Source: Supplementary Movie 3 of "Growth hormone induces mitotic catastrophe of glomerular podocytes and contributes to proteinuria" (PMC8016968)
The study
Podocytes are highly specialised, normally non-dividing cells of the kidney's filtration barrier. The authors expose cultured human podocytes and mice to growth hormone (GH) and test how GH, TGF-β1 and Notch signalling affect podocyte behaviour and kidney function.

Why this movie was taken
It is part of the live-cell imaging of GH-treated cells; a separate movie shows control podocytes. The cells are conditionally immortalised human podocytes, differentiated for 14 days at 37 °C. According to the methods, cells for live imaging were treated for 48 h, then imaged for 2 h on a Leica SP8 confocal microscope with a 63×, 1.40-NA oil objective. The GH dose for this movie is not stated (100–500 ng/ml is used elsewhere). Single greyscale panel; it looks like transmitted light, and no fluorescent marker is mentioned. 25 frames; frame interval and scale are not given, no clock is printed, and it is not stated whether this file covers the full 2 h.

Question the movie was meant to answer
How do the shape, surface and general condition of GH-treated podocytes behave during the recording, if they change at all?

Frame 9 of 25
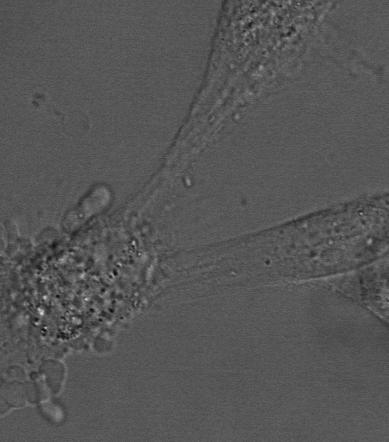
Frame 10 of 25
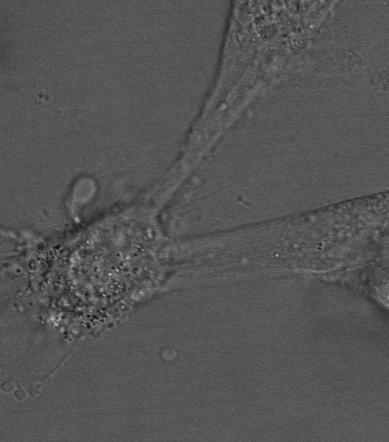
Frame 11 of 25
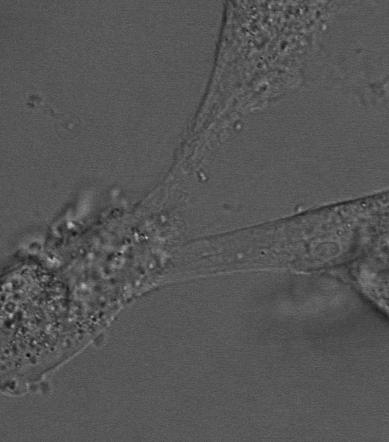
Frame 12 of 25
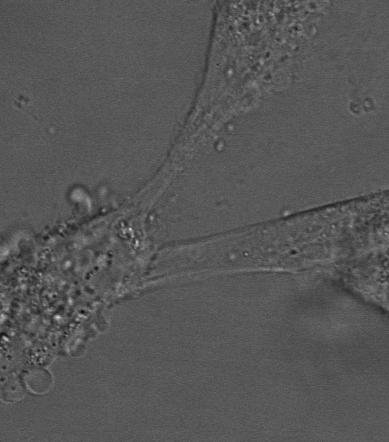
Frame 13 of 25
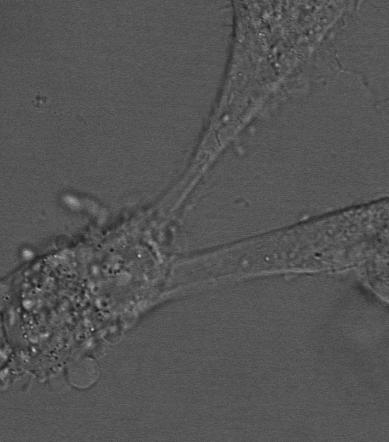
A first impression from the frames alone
One podocyte blebs for the rest of the movie while attached neighbours stay smooth. Seen: the central cell blebs from frame 9 to the end without respreading or breaking up. The visible parts of both connected neighbours stay largely smooth, apart from one doubtful rounded outline beside the upper one. Inference: a uniform response to GH or to imaging is unlikely to be enough on its own. Cell-cycle state, prior damage, GH signalling level or loss of matrix adhesion may set the threshold. Prolonged bleb turnover without fragmentation is compatible with a living contractile cell, but does not rule out slow death or failed mitosis.

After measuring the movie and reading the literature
One podocyte blebs; one attached neighbour does not
In one recording, one kidney cell contracts and bubbles to the end while the one neighbour that can be followed stays attached without visible bubbles; a second joined cell pulls away midway and a third may be bubbling too, and the paper already shows this bubbling cell as its example of dying cells.

No test of cause can be run on this movie: it has no death marker, signalling reporter, matched control or time scale. What follows concerns one field.

The first reader saw one growth-hormone-treated podocyte blebbing from frame 9 to 25 while attached neighbours stayed smooth. The blebbing holds; the neighbour claim holds for 1 of 2 joined cells.

The central cell starts flat and granular with a thin lamella. Small round bodies line its margin by frames 7-8 and large blebs appear at frame 9. All 17 frames from 9 to 25 have blebs. Over frames 17-25 the footprint stays near 22,000 px while 4-14% is gained and 6-9% lost per step. It neither respreads nor breaks up.

The rear neighbour stays attached with no visible blebs. In frames 19-25 its body correlates at a median 0.82 between successive frames, against 0.23 for the central body and 0.14 for background. Earlier the contrast is weaker: in frames 9-16 the rear body gives 0.40 and the central body 0.18, because the rear cell is shifting and settles only around frame 18. The central cell's upper edge is also less changeable late on, at 0.48.

The upper neighbour loses its bridge between frames 16 and 17. Before that it is no better correlated than the central cell's upper edge (both 0.33) and carries ambiguous beads and a rounded outline. A tall cell at lower right has changing out-of-focus lobes and may be blebbing.

The interpretation is partly supported. The cells differ, but a uniform stimulus or light dose need not give a uniform response: fractional killing in uniform conditions is established. Blebbing cells can recover elsewhere, so life or death is undecided. No rounding or furrow precedes the blebs, which leaves failed mitosis without visual support.

The paper already shows this cell as apoptosis in Supplementary Fig. 4c, neighbours included. Its flow plot has 39% unstained and 58% annexin-positive cells after GH, so a dying cell beside a healthy one is expected.

Neither other movie is a fair test. GH Movie 2 has no sustained blebbing; the control has about 17 distinct images with different optics, and one small cell there contracts with a rounded lobe.

Verdict: a real but narrowed observation, ordinary cell-to-cell variation at about 65%, already displayed by the authors. Whether lamella and tether loss cause the blebbing is untested.

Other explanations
Not exclusive; figures overlap.
1. Adhesion loss or tension, living contractile blebbing: about 35% as a contributor, 15% as sole cause. For: lamella lost around the time blebs appear; tether lost at 16-17; rear cell pulled about and then static after frame 18; footprint flat with turnover. Against: cause and consequence are not separated.
2. A field-wide response (GH, light or handling) with other cells affected differently or later: about 30%. For: upper retraction, upper beads, lower-right lobes. Against: rear cell shows no blebs through frame 25. Light damage specifically cannot be tested.
3. Failed mitosis: about 10%. For: the paper's theme and Fig. 3. Against: flat and spread in frames 1-6, no rounding or furrow; no chromosome marker.
4. Imaging artefact: under 3%.

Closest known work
Nearest: PMC8016968 (source; passages, figures 3-4 and supplement opened). Same cell, same blebbing, called apoptosis, plus a mixed live and dying population. Left as new: only the uncommented contrast with 1 of 2 joined neighbours and the loss of the upper bridge, in one field.
PMC4461398 (opened passages): clonal cells under a uniform death ligand split by a caspase threshold; same principle, other cells, with reporters.
PMC10928192 (opened passages, review): heterogeneous fate under TNF.
PMC10329692 (opened passages): neuronal cells recover from blebbing, so blebbing alone does not prove death.
PMC4383073 (opened passages): podocyte apoptosis and detachment almost together after puromycin.
PMC5706520 (keyword search only, no body hits): high-glucose podocyte mitotic catastrophe.
PMC8087448, PMC11139034 (search abstracts only): ROCK1 cleavage drives apoptotic blebbing.

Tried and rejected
Whole-cell masks for frames 16-25 merged the neighbours; replaced by a cropped mask. Automated rear-process width was invalid; replaced by a kymograph. The first correlation test allowed only 6 px of motion, so I repeated it with 28 px: the late contrast held, the early one was weak. Tracking in frames 1-9 failed (match mostly under 0.5), so cell movement and stage drift before frame 9 are not separated. Single blebs could not be followed.

